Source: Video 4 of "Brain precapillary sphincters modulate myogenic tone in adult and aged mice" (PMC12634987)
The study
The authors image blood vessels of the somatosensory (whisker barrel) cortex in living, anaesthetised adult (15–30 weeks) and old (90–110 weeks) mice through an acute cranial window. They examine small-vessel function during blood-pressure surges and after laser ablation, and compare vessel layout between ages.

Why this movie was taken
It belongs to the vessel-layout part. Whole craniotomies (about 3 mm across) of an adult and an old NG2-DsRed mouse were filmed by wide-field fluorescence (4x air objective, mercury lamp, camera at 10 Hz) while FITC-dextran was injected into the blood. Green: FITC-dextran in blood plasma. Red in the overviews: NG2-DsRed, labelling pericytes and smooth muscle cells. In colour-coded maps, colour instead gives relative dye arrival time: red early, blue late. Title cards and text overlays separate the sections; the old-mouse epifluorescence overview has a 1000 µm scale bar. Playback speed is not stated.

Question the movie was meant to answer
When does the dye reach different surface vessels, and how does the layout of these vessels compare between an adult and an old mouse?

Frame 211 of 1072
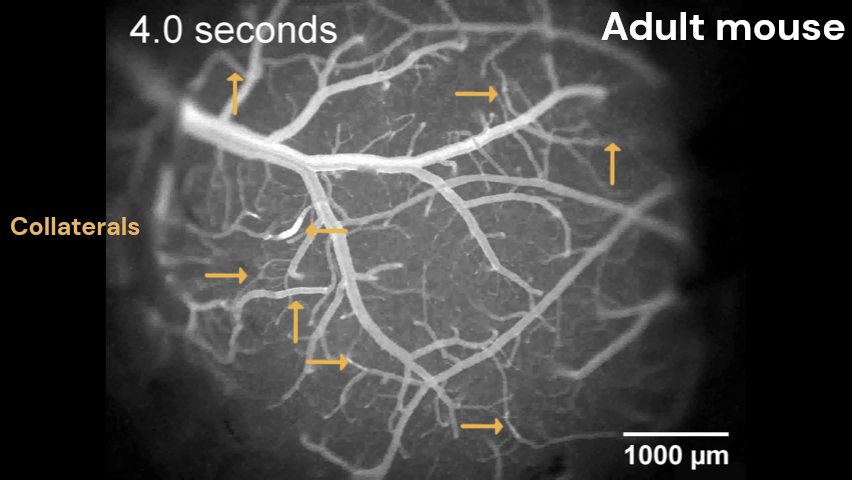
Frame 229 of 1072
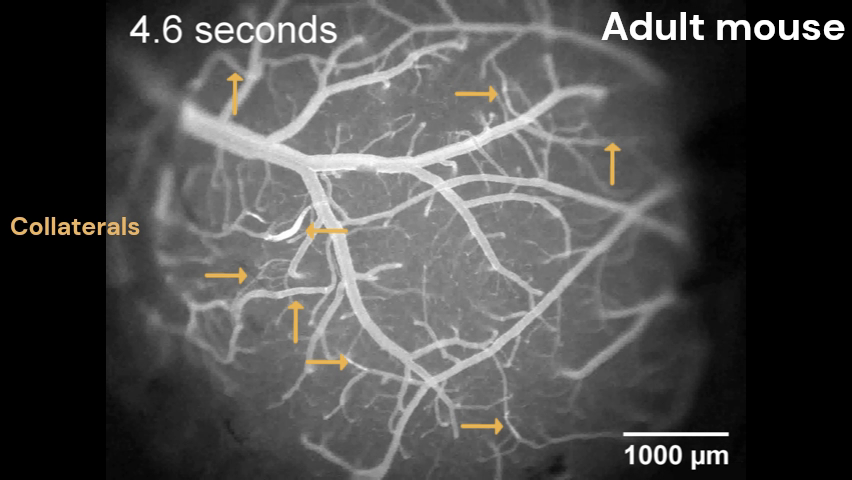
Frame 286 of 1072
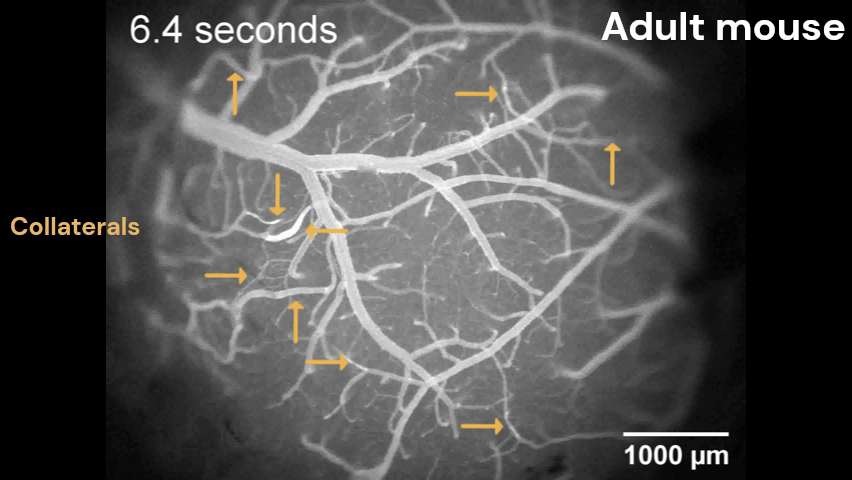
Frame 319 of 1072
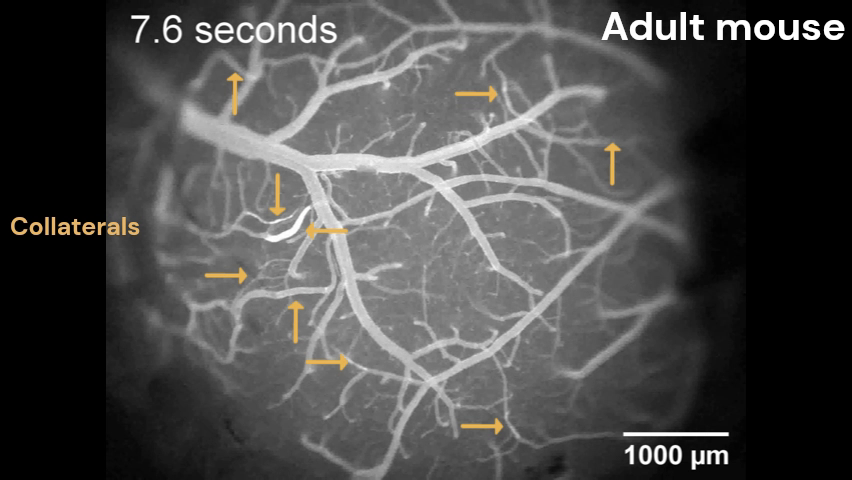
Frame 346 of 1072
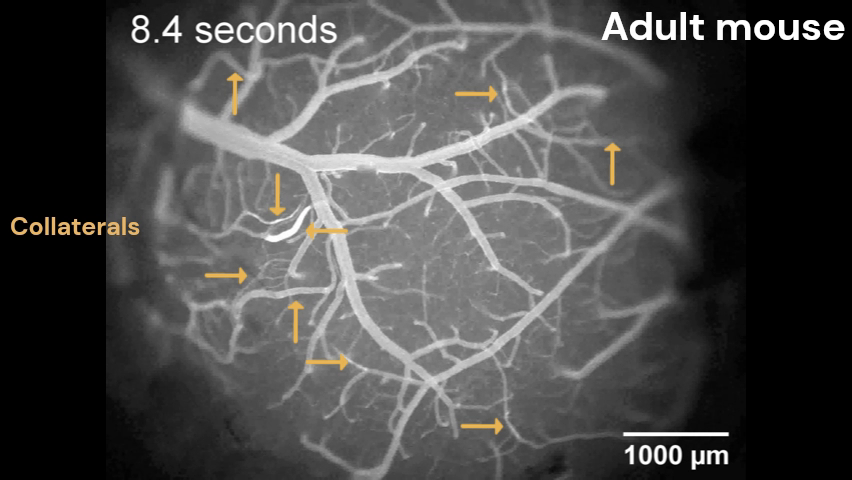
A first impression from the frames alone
A collateral traps first-pass plasma for about six seconds, after holding a dark plug of unlabelled blood. Seen: at 1.0-2.0 s an unlabelled segment, darker than the tissue, sits between two filled ends. The segment then becomes the brightest in the field and stays near saturation to 10.0 s while its feeders clear. It no longer stands out in the later overview. Inference: almost no net exchange occurs at rest, and even pulsation does not mix the contents away. The wall of such a vessel would experience very low shear although the lumen is wide and open. Established: low or changing shear alters endothelial signalling, and stagnant collaterals are reserve routes. A stagnant segment might also have an unusual haematocrit and oxygen level.

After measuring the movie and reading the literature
Nearly still blood in a brain bypass vessel
In one adult mouse, 2 of 9 marked bridging vessels on the brain surface filled with dye very slowly and were still holding bright dye at the end of a 10-second recording, after the supplying arteries had dimmed.

This is one adult mouse and 2 of 9 arrowed collaterals. Red-cell motion and core decay cannot be tested, and nothing can be said about decay before 5.5 s.

Two arteries on the cortical surface are joined by a short, wide collateral. When dye arrives, both ends light up within a second but the middle stays dark. Its darkness resembles that of unfilled vessels nearby, so it is ordinary unlabelled blood.

The first reader's held plug needs correcting. A kymograph shows the dark blood being displaced: a labelled front creeps in from the east at about 11 px/s, a short front enters from the west, and no dark blood remains by about 4.5 s. Where it left is unknown.

The segment is then the brightest vessel in view. Saturation is a serious worry: gain changes, and most late clipped pixels belong to this vessel. Its unclipped edges do not dim after 5.5 s. The same measure does register the feeders' earlier fall, and a simulation says it would catch a 40% core decay but not one of 20%. Two results count against a simple reading. The edge measure falls between 3.5 and 5.5 s, as clipping at changing gain would predict; and the feeders are flat after 3.5 s, so flatness alone proves little. What carries the case is the excess over the feeders, which lasts to 10 s and is gone in the later overview. A thinner, mostly unsaturated collateral above fills even more slowly, from the west, and also holds its signal. A field-wide screen ranks these two highest, but is not perfectly specific.

Near-peak plasma kept by almost still blood is the best reading. Low shear is inferred; balanced pressure as the cause, haematocrit and oxygen are untested. Slowly flowing, red-cell-poor plasma remains the main alternative. The old-mouse section shows no case but is too short, and the two other movies opened have no bolus.

The source paper uses the recordings for collateral topology; the text passages searched, Fig. 6 and Supplementary Fig. 8 do not report stasis. The physiology is established: resting mouse brain collaterals have no flow or slow to-and-fro flow averaging zero, with low shear and oxygen, because pressures at the two ends are similar. Anaesthesia and borderline hypotension may contribute. What remains is a visual signature of a known state.

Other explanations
1. Saturation hides decay down to feeder level (about 7%): clipping and gain changes are real, and the area falls from 3.5 to 5.5 s, which clipping itself predicts. Against it: edges flat after 5.5 s, still well above the feeders, and a mostly unsaturated second vessel that stays flat.
2. Red-cell-poor plasma (skimming) makes the lumen bright while slow flow continues (about 10% alone, 15% more as contributor). Flat feeders after 3.5 s leave room for this. Against it: the plug absorbs like ordinary blood, and the excess is absent in the overview, whose delay is unknown.
3. Greater vessel width or depth (under 3%): no excess in the overview.
4. Thrombus or permanent block (under 3%): the dark column moves out.
5. Preparation or injection transient (about 30% as contributor): acute window, alpha-chloralose, MAP 63.5 mmHg in adults. This would change the cause, not the observation.

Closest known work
Nearest opened: PMC6695737 (passages read). Anaesthetised mouse brain collaterals, cranial window, 30 s observation: no flow or slow to-and-fro flow with about zero net direction, with low/disturbed shear and low blood oxygen; it cites earlier work including Toriumi 2009 (not opened). Same: near-zero converging flow and its consequences. Left as new: only the dye signature (dark gap, slow front, retained bright segment) in 2 vessels.
PMC9232412 (passages read): low, intermittent, bidirectional flow in leptomeningeal anastomoses because pressures are similar.
PMC12561270 (passages read): rat collateral flow becomes unidirectional and fast after MCA occlusion; against my low-shear inference, its baseline Wistar shear is 13.7 dyn/cm2.
PMC7067739, PMC11526934: search openings only, stroke collaterals. The 9 searches found no paper describing a retained bolus in a resting pial collateral; this is not proof of absence.

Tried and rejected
Core decay fit: impossible, clipped. Absolute normalisation: gain and offset vary (corner level 1-41). Edge test before 5.5 s: apparent fall, confounded by clipping at changing gain. Pulsation: not attempted; 10 Hz sampling and compression too coarse. A dim bolus tail entering from the east was looked for: the bright/dim boundary near 70 px stays fixed at the vein edge and is unreadable. Field-wide overview screen: not specific above 1.4 (three other small clusters), covers x 140-580, y 80-430 and therefore misses edge collaterals; its ratio-map picture came out blank and only the printed numbers were used. First registration failed on a function argument, redone (correlation 0.86). Old mouse: too short for a fair negative.

